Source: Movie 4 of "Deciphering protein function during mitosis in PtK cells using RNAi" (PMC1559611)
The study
The authors set up siRNA knockdown in PtK cells, flat rat-kangaroo (Potorous tridactylus) kidney cells with few, large chromosomes, and use it to study mitotic proteins. One is MCAK, a Kinesin-13 that depolymerizes microtubules and is found at centromeres in mitosis. They compare knockdown with blocking the protein by antibody injection.

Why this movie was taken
It is the antibody-inhibition example; Movie 3 is the matching cell injected with control IgG, and Movies 1 and 2 are the siRNA cells. A cell in prophase was microinjected with anti-MCAK antibody and then followed by time-lapse phase contrast (40x/0.60 objective, 36-37.5 °C). The cells are probably PtK2; the line is not stated for this movie. There is one panel and no fluorescent marker; grey levels are phase contrast only. The methods give 30 s between images, so 169 frames would be about 84 min if none were dropped. No clock or scale bar is visible in the first and last frames.

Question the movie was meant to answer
How do the chromosomes behave, and how does the cell proceed through mitosis, after anti-MCAK antibody is injected?

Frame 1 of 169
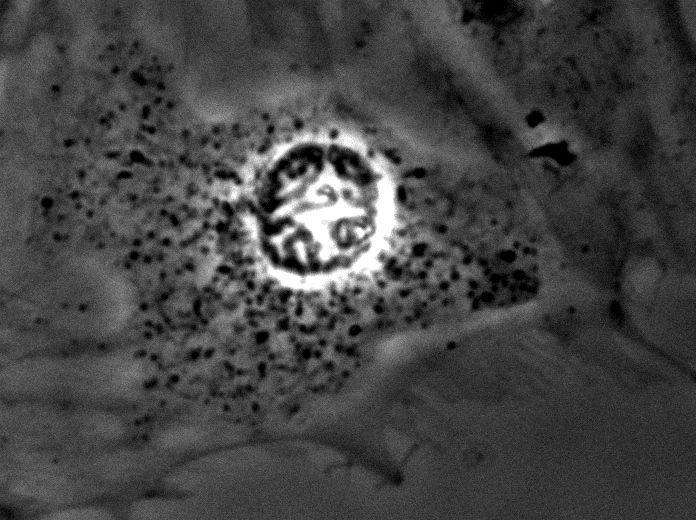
The flat kidney cell is in late prophase: its few large chromosomes have condensed into thick, curved rods, dark in phase contrast because they are dense, and most lie against the inner face of the nuclear envelope. That envelope still seems to be intact, since the nucleus keeps a smooth, round outline and the granules, probably mitochondria and vesicles, stay outside it. The cell remains spread among its neighbours, as PtK cells typically do through mitosis.

Normally, envelope breakdown lets microtubules from the two centrosomes reach the kinetochores. Sister chromatids then attach to opposite poles, the chromosomes congress to the metaphase plate, and anaphase follows once the spindle checkpoint is satisfied. MCAK removes tubulin from microtubule ends, and work in other cells shows that at centromeres it helps release wrongly attached microtubules and keep attachments dynamic.

The injected anti-MCAK antibody is meant to block this activity acutely, leaving the protein present, unlike siRNA. If MCAK is needed, chromosomes might align poorly, anaphase might be delayed, or chromatids might lag. Nothing here yet shows an effect: condensation looks normal, and kinetochores probably have little access to spindle microtubules until the envelope opens. Microtubules, centrosomes and the antibody itself are not visible, so chromosome behaviour will be the readout.

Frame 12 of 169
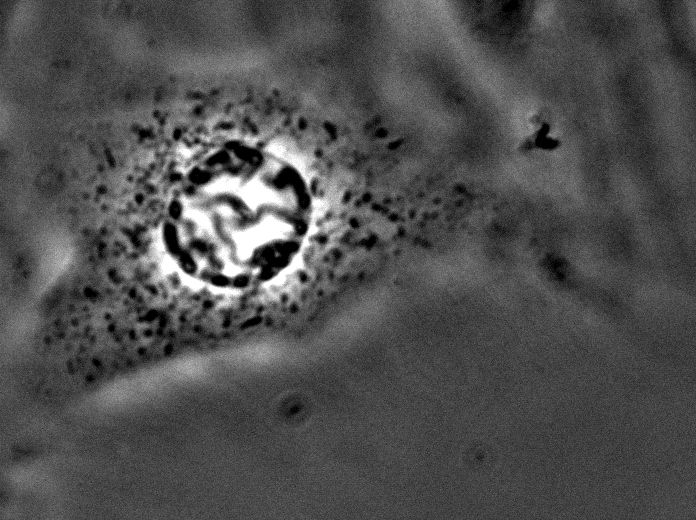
The cell is still in prophase about five and a half minutes on (at 30 s per image), with its chromosomes condensing further behind a nuclear envelope that appears closed: the outline stays smooth and granules remain outside. Condensin-driven compaction probably explains why the chromosomes now look like thicker, better separated rods around the nuclear rim, with clearer nucleoplasm between them, though a focus shift could add to this. A grainy body at the rim, perhaps the nucleolus, is pale and distinct to about frame 8, then darkens and merges with neighbouring chromosomes into one lobed mass.

The larger change is in cell shape. The cell draws in its margins, most clearly between frames 7 and 10, so granules gather around the nucleus, which moves with the cell body. This corrects my remark that it stays fully spread: it is partly rounding up, probably by loosening adhesions and contracting its actomyosin cortex, although injection stress could contribute. MCAK inhibition remains untested while kinetochores are enclosed.

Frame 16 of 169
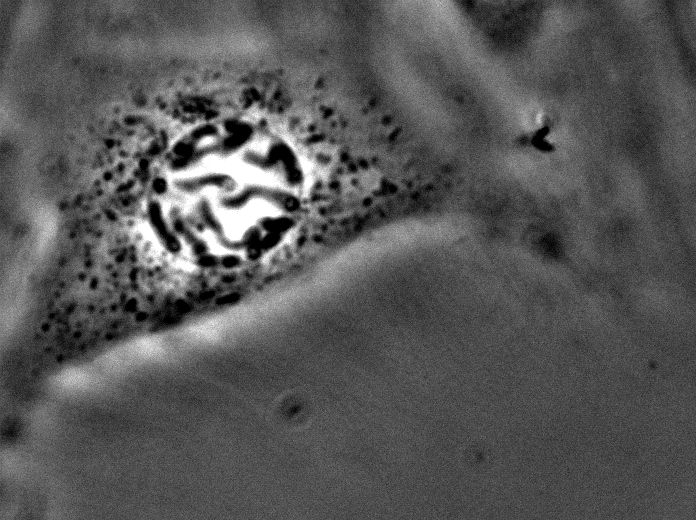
The cell is still in prophase two minutes later (at 30 s per image), and its chromosomes are held in place while the cell body around them contracts. From frame 13 onward, the same rods keep nearly the same positions around the nuclear rim and across its middle, as expected if many remain tethered to the inner envelope and no spindle microtubules are pulling on them. The envelope probably still acts as a barrier: the nucleus stays round, a fine outline bridges some gaps between chromosomes, and granules remain outside. The chromosomes look slightly crisper, but focus could account for that.

The free edge keeps drawing in, most strongly on the flank to the right of the nucleus, and becomes a taut, smooth arc. Granules crowd behind it and the nucleus shifts away from it. Actomyosin tension between remaining adhesions probably drives this, whether from mitotic rounding or injection stress. Neither change reveals a loss of MCAK function yet.

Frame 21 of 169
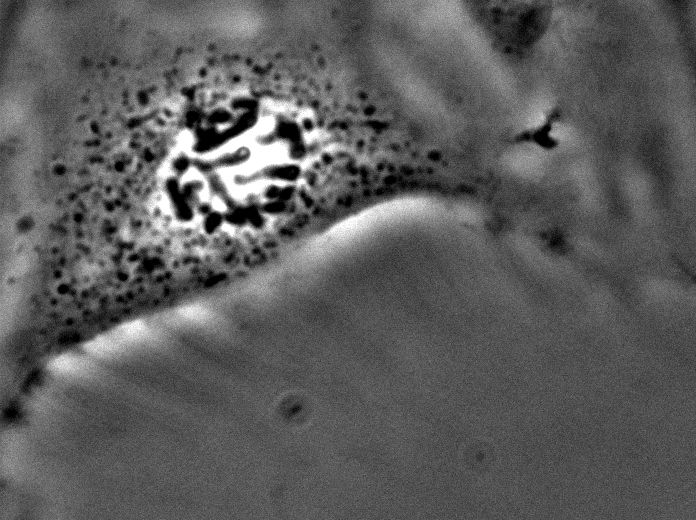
The cell reaches the end of prophase, and its nuclear envelope is probably starting to give way about nine to ten minutes in (at 30 s per image), without having collapsed. The fine, round boundary still links chromosomes at frame 17, fragments over the next minute, and gives way to an irregular outline. Cdk1-driven disassembly of lamina and pores probably underlies this.

The nuclear region also shrinks, to roughly 10-15% narrower between frames 18 and 21, as if it were losing the support of a sealed envelope. The chromosomes on the upper side bunch into a thick bar and those on the lower side shift inward, yet most keep the same neighbours. The nucleoplasm stays clear and granules remain outside, so a barrier or remnants of one probably still exclude them. The spindle is not visible, and first microtubule contacts could already contribute to the inward shift.

Kinetochores are probably only beginning to become accessible, so MCAK inhibition can scarcely have acted yet. This early disorder is also normal and is not a phenotype.

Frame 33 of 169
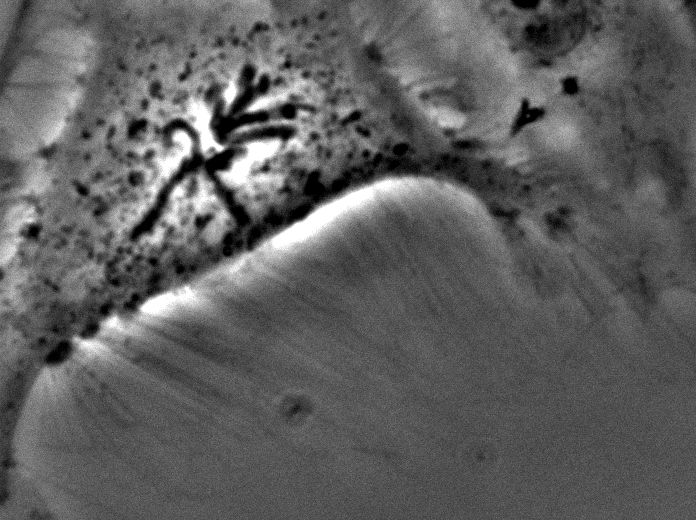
The cell moves into prometaphase, and its spindle is now arranging the chromosomes. The clear, rounded chromosome region persists to frame 23 and collapses by frame 25, so envelope breakdown is probably complete about 11-12 min in at 30 s per image.

By frame 27 the chromosomes have gathered into two neighbouring clusters, their inner ends converging and their arms fanning outward. The arms at the lower side, curled at first, straighten and reach outward by frames 31-33. Microtubules probably pull kinetochores inward, while growing microtubules and chromokinesins push the arms away.

The arms fan mostly to one side of each cluster, which suggests that many chromosomes are mono-oriented, perhaps around poorly separated poles, but the poles are not visible. A normal prometaphase can look like this, so MCAK inhibition has apparently not prevented initial attachment, and whether attachments become bi-oriented remains open. Fine retraction fibres still anchor the drawn-in edge.

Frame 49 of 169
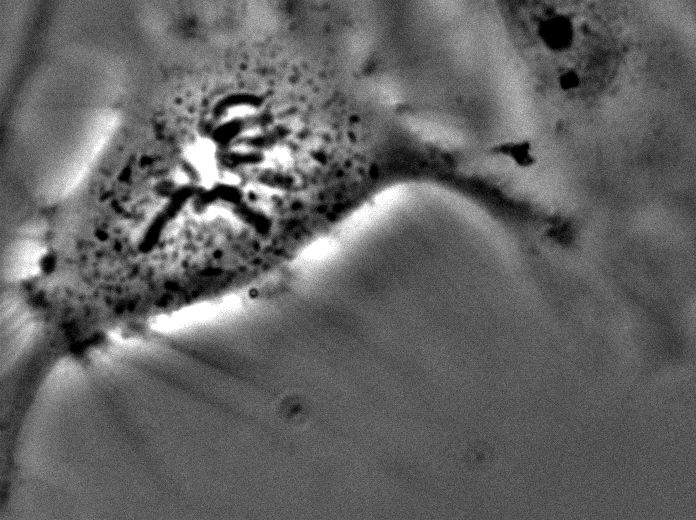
The cell is still in prometaphase eight minutes on, about 12 min after envelope breakdown, and its chromosomes have not formed a metaphase plate. They instead ring a clear zone that excludes granules and opens up between the upper and lower groups from about frame 41. The lower-left chromosome shows the geometry best: its curled arm straightens, and by frames 41-44 it forms a V with its bend facing the clear zone and both arms trailing outward. The centromere probably lies at the bend, held toward a pole while polar ejection forces push the arms away.

By frame 49 the chromosomes change tilt and spacing but still radiate, which strengthens the case for mono-orientation around one pole or two close poles. A short bipolar spindle seen obliquely could look similar. Failed correction of attachments without MCAK activity, or a spindle defect, could explain this, but a normal prometaphase can last this long.

The cell also keeps contracting, its right flank thinning to a narrow strand.

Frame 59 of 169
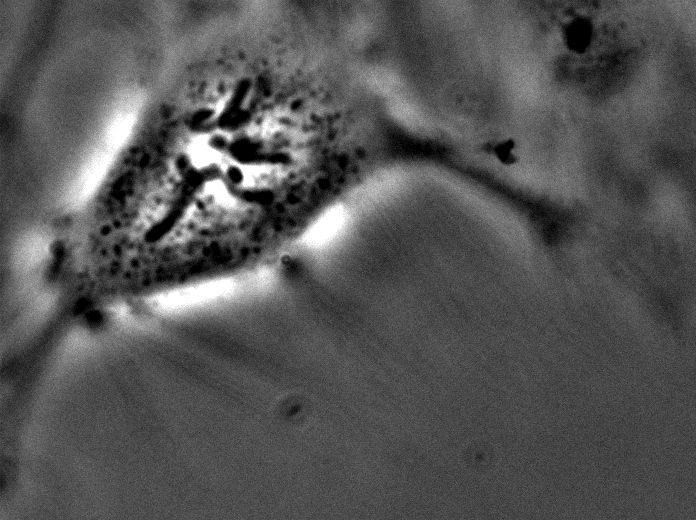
The cell remains in prometaphase about 17 min after envelope breakdown, and its chromosomes shift around the clear zone without aligning. Between frames 52 and 57 most form a one-sided fan, inner ends at the clear zone and arms outward, while the lower-left rod swings away and back like a chromosome pivoting about a held centromere. This fits mono-orientation around one pole or close poles, with polar ejection forces holding the arms out.

By frame 59 the clear zone has narrowed and several chromosome ends border it more evenly. Some kinetochores may have moved inward, but a focus change also brings different parts of the chromosomes into view. The lower V separates into distinct rods by frame 54, so at least its frame 49 shape was probably not one bent chromosome, weakening my use of it as evidence for spindle geometry.

Without a plate, impaired attachment turnover after MCAK block remains plausible, but slow normal congression is not excluded. The cell body narrows further, crowding its granules.

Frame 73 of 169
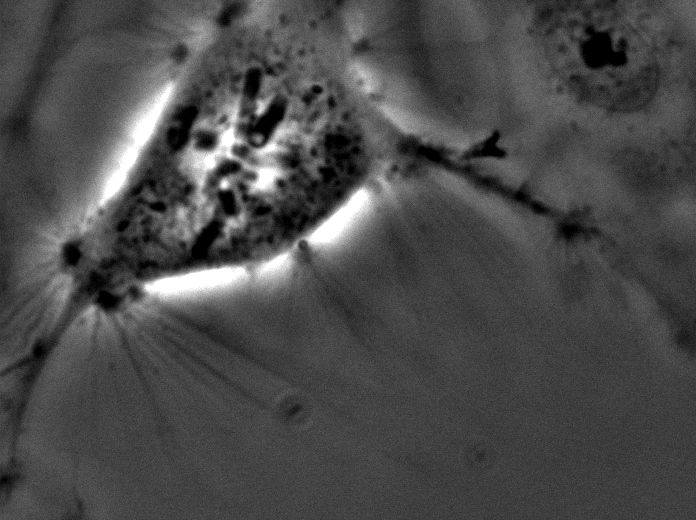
The cell is still in prometaphase about 24 min after envelope breakdown, but its spindle may now be partly bipolar. From frame 64, chromosomes begin to bridge the clear zone, and by frame 71 a rough column runs from the lower rod through the centre toward the upper rods, with granule-free areas on both sides. These could be two half-spindles, which weakens my preference for a single pole, although the poles remain invisible.

Congression is incomplete. The lower rod swings upright with its inner end near the centre, as if pivoting about a held centromere, while a chromosome at the upper left drifts to the cell's left margin, outside the column. It may be mono-oriented and pushed outward by polar ejection forces. Blocked MCAK could slow correction of such attachments, but normal prometaphase also has stragglers.

At frame 73 the column looks broken, but the sharper retraction fibres indicate a lower focal plane, so I would not read this as lost alignment.

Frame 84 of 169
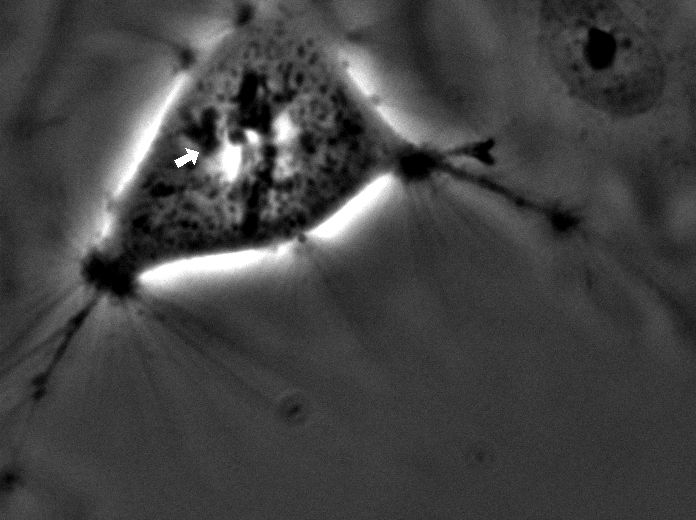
The cell has built a bipolar spindle and brought most of its chromosomes into a plate seen edge-on, about 30 min after envelope breakdown. From frame 77 the broken, tilted column closes up and straightens, with a granule-free zone on each side that is probably a half-spindle. The alignment persists through changes of focus, so it is real, and my earlier preference for a single pole no longer holds, at least for this stage. Most kinetochore pairs have therefore probably bi-oriented despite the antibody.

One chromosome, which the authors mark with an arrow from frame 81, stays off the plate beyond the left clear zone. It changes shape and tilt but makes no clear progress toward the plate, as expected if it is mono-oriented near the left pole. Blocked MCAK could leave a wrong attachment uncorrected, though a late congressor is still possible. Another chromosome end still projects from the plate on that side. The chromatids have not separated, consistent with an active spindle checkpoint.

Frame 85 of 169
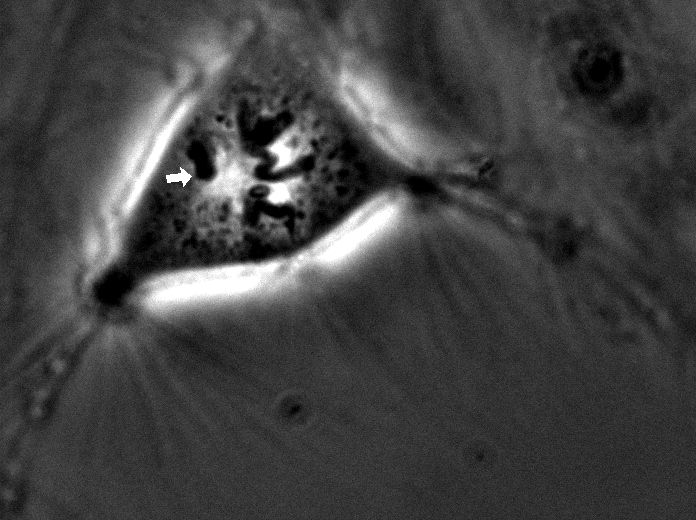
The cell remains in a late-prometaphase or metaphase-like state half a minute later (at 30 s per image), with one chromosome still off the plate. The neighbouring nucleus and the retraction fibres blur together while the chromosomes sharpen, so the new view is mostly a higher focal plane, not a sudden rearrangement.

At this level the arrowed chromosome is a compact, thick rod beyond the left clear zone, with no obvious separation of its sister chromatids. It has barely moved relative to the cell, which fits persistent mono-orientation near the left pole.

The other chromosomes keep their left-hand parts near the plate, but several arms sweep far into the right clear zone. In PtK cells, long arms often trail off the plate while centromeres stay aligned, so bi-orientation is still likely. The plate is looser than the edge-on view in frame 84 suggested, however, and kinetochores cannot be seen. No second chromosome group is moving poleward, so anaphase has not begun.

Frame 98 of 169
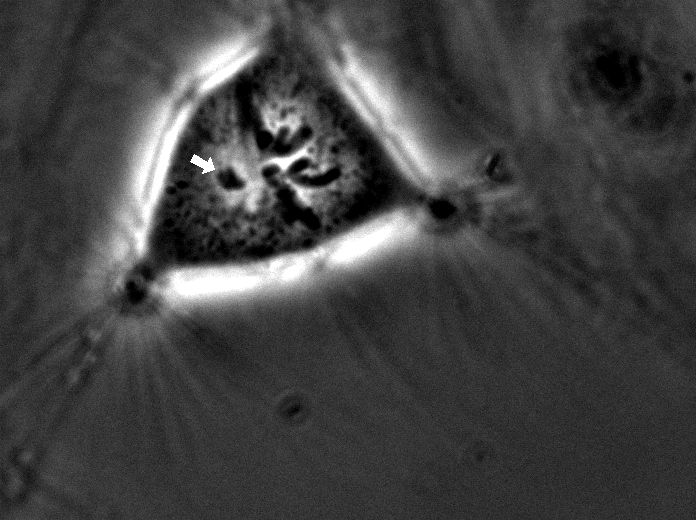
The cell remains in prometaphase about 37 min after envelope breakdown, and its spindle now holds the chromosomes in a splayed array, not a tight plate. By frame 94 their inner ends cluster beside the left clear zone while arms fan upward, rightward and downward, and by frame 98 one long chromosome extends toward the top of the cell. The spindle may be tilting so that we see the plate obliquely, or some chromosomes may be losing alignment. The edge-on plate of frame 84 was therefore less stable, or more dependent on viewing angle, than I suggested.

The arrowed chromosome shortens from a rod to a compact body between frames 87 and 88, probably by tipping toward the viewing axis around a held inner end. It then shifts slowly inward: its distance from the cell's left margin, which hardly moves, nearly doubles between frames 85 and 98, and its gap to the nearest central chromosomes narrows. Slow congression could explain this, though a tilting spindle would also foreshorten the gap. It has not joined the others by frame 98, so its attachment is probably still incomplete. Blocked MCAK could delay its correction, but in other work normal PtK cells with a mono-oriented chromosome also wait this long. No anaphase separation is visible.

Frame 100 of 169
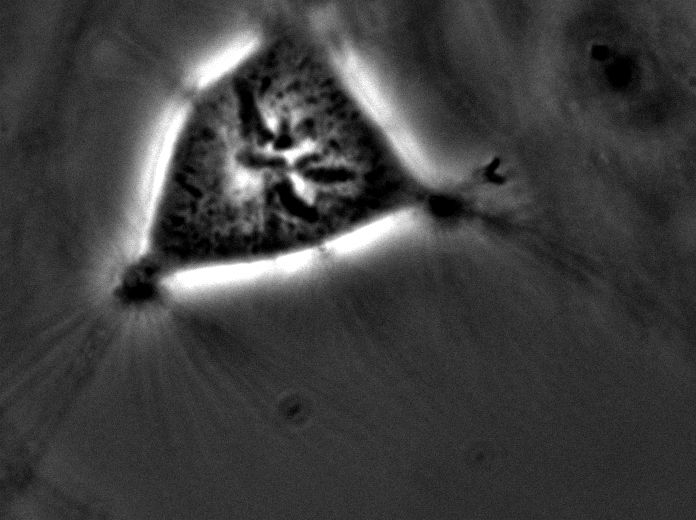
The cell is still in prometaphase one minute later (at 30 s per image), but the off-plate chromosome may be starting to congress. Its compact body is no longer at its old position beyond the left clear zone. A horizontal rod now crosses that zone, with its outer end where the authors' arrow pointed half a minute earlier and its inner end among the central chromosomes. The arrowed chromosome has probably swung from a tipped to a flat orientation while its inner end moved toward the plate, perhaps pulled by a newly attached kinetochore. The focus dropped and partly returned over this minute, however, so an arm of a central chromosome coming into view could look the same.

If the move is real, it weakens my reading of persistent mono-orientation and suggests that MCAK block delays attachment or its correction without preventing it. The other chromosomes stay splayed around the centre, with no anaphase separation.

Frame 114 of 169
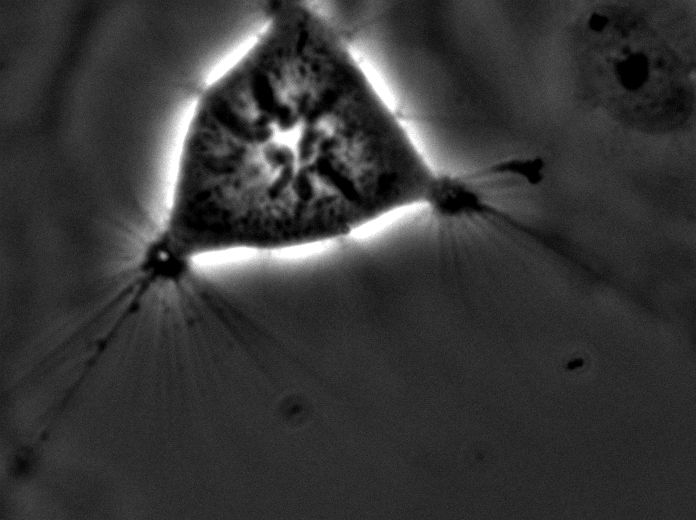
The off-plate chromosome has probably joined the others, and the spindle then arranges them all as a rosette, still without anaphase, about 45 min after envelope breakdown (at 30 s per image). The rod that crossed the left clear zone draws its outer end steadily inward from frame 100 and merges with the central group by frame 103, while focus stays nearly constant. This is what late congression would look like, and it favours a delayed attachment over one that is never corrected. The identity of the rod was not followed through the focus change before frame 100, however, and an arm tilting out of view could look similar.

From frame 105 the inner ends close around one central, granule-free zone, and by frames 107-109 rods radiate from it on most sides, while the clear zone to its left fades. The rosette persists through frame 114 despite a lower focus. Most simply, the spindle has tipped so that we look along its axis, with centromeres probably ringing the central microtubules and arms pushed outward. Collapse toward a single pole, perhaps favoured by faulty microtubule depolymerization, would look similar, and the poles remain invisible.

No two sets move apart, although an end-on view could hide early separation, so the wait fits a checkpoint that is not yet satisfied.

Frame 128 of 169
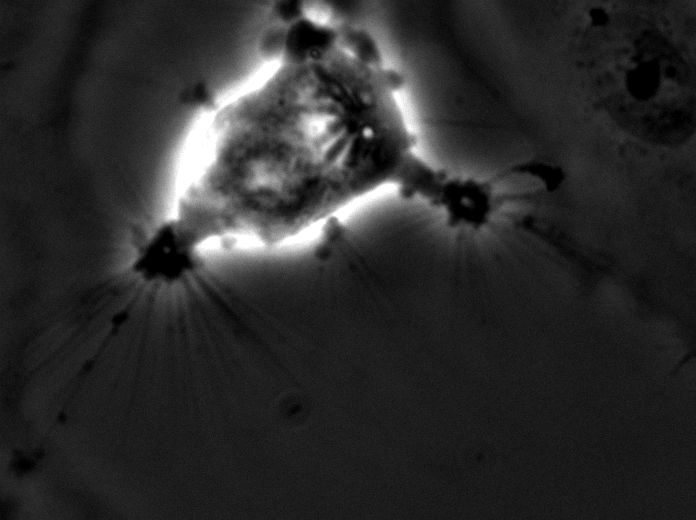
The cell enters anaphase, probably between frames 116 and 119, about 46-47 min after envelope breakdown at 30 s per image. A chromosome at the rosette's lower right opens into a loop at frame 116, as if its sister arms were parting. The rosette then breaks up within about 90 s into more, thinner rods, as expected when APC/C activation lets separase cleave cohesin.

By frames 126-128, one set converges near the right margin with arms trailing back, probably pulled poleward by its centromeres. Dark material around a second clear area at the lower left is probably the sister set, tilted and out of focus. This favours a bipolar spindle seen end-on in the rosette over my alternative of monopolar collapse. MCAK block therefore did not prevent anaphase, though a modest delay remains possible. A looped arm lies within the widening clear zone from frame 121, but by frames 125-127 its inner end points to the right-hand pole like the rods beside it, so it is more likely a trailing arm than a chromosome left behind. The former stray chromosome cannot be told apart from the rest.

Small blebs appear at the margin from frame 124 and multiply by frames 127-128, probably from anaphase cortical contraction, but no furrow is clear.

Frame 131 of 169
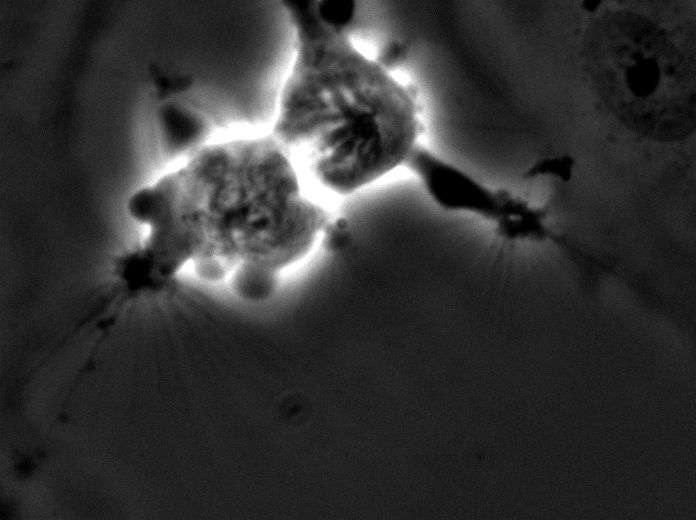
The cell is now in cytokinesis, cleaving between the two anaphase poles about 6-7 min after anaphase onset (at 30 s per image). The cortex is only slightly indented at frame 129, but both flanks cut in deeply by frame 130, and by frame 131 two rounded daughters are separated by a bright cleft. RhoA-driven actomyosin, positioned by the anaphase spindle, probably powers the furrow. A thin bridge probably persists, hidden by the phase halo.

In the right daughter, chromosomes still converge near the pole with arms trailing toward the furrow. Dark clumps in the left daughter are probably the sister set, although granules could contribute. No chromosome visibly spans the cleft, but the halo could mask a thin strand, and the stray chromosome's fate remains unknown.

Large blebs swell at frame 130, and the right-hand one retracts by frame 131, suggesting that pressure from contraction escapes through weak polar cortex. MCAK block has therefore not prevented furrowing.

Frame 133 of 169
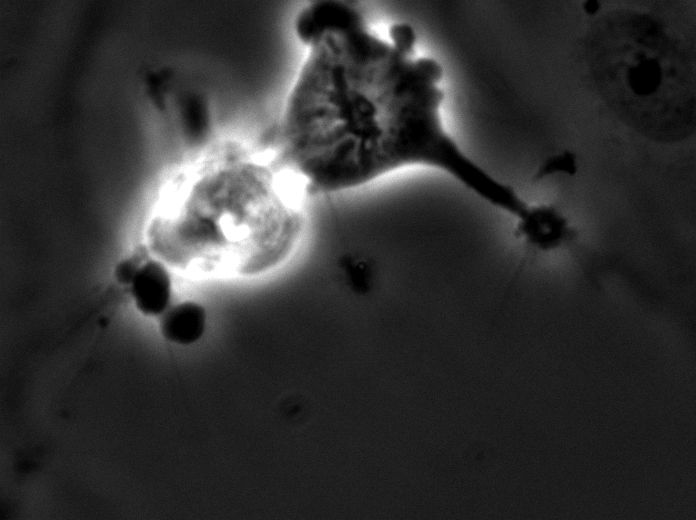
The two daughters stay separated one minute later (at 30 s per image), and both keep bulging, but they change shape in different ways. The left daughter contracts and rounds up, becoming thick enough to turn bright in phase. Its blebs turn over within one or two images: those below it are gone by frame 132, while a large one swells on its upper left, and by frame 133 two dark, round protrusions sit near its left anchor. Contractile pressure probably drives these bulges, and a rebuilt actin cortex then retracts them. The right daughter stays flatter between its anchors and puts out a row of smaller buds along its outer edge, away from the furrow, where polar cortex is probably weak. The swelling in its strand merges into the cell body.

In the right daughter, the chromosomes change from a fan converging on one point to a bar across the spindle axis, with arms still trailing toward the furrow. This fits late anaphase, with the centromeres drawn poleward, although a higher focus and a turning spindle could add to the change. The left set is masked by cell thickness, and the bright cleft still hides any bridge or lagging chromosome.

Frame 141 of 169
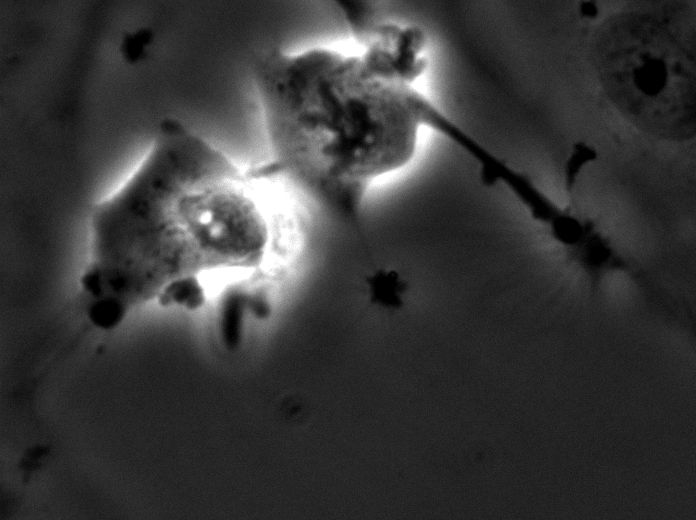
The daughters are now joined by a narrow bridge, about 11-12 min after anaphase onset (at 30 s per image). The right daughter tapers to a thin strand across the cleft at frame 135, and from frame 136 a short, dark rod spans it and persists through frame 141, supporting my earlier guess. It is probably a midbody, dense with bundled microtubules, although a thin chromatin strand cannot be excluded. No thick chromosome arm crosses.

The left daughter repeatedly contracts and relaxes: rounded and bright at frames 133, 136 and 140, it flattens at 134 and 137, bulges broadly at 138, and spreads again by 141. Unstable actomyosin tension, with the cortex tearing and rebuilding, probably drives these swings, so the earlier rounding was not a lasting change. Its oval, grainy body at frame 141 could be the chromosome mass or an early nucleus.

The right daughter keeps its bar of chromosomes with side arms through about frame 140, then they look more clumped at frame 141 as the cell turns paler. They may be gathering in telophase, but focus and cell thickness also change. Its anchoring strand thins and beads. The stray chromosome remains untraceable.

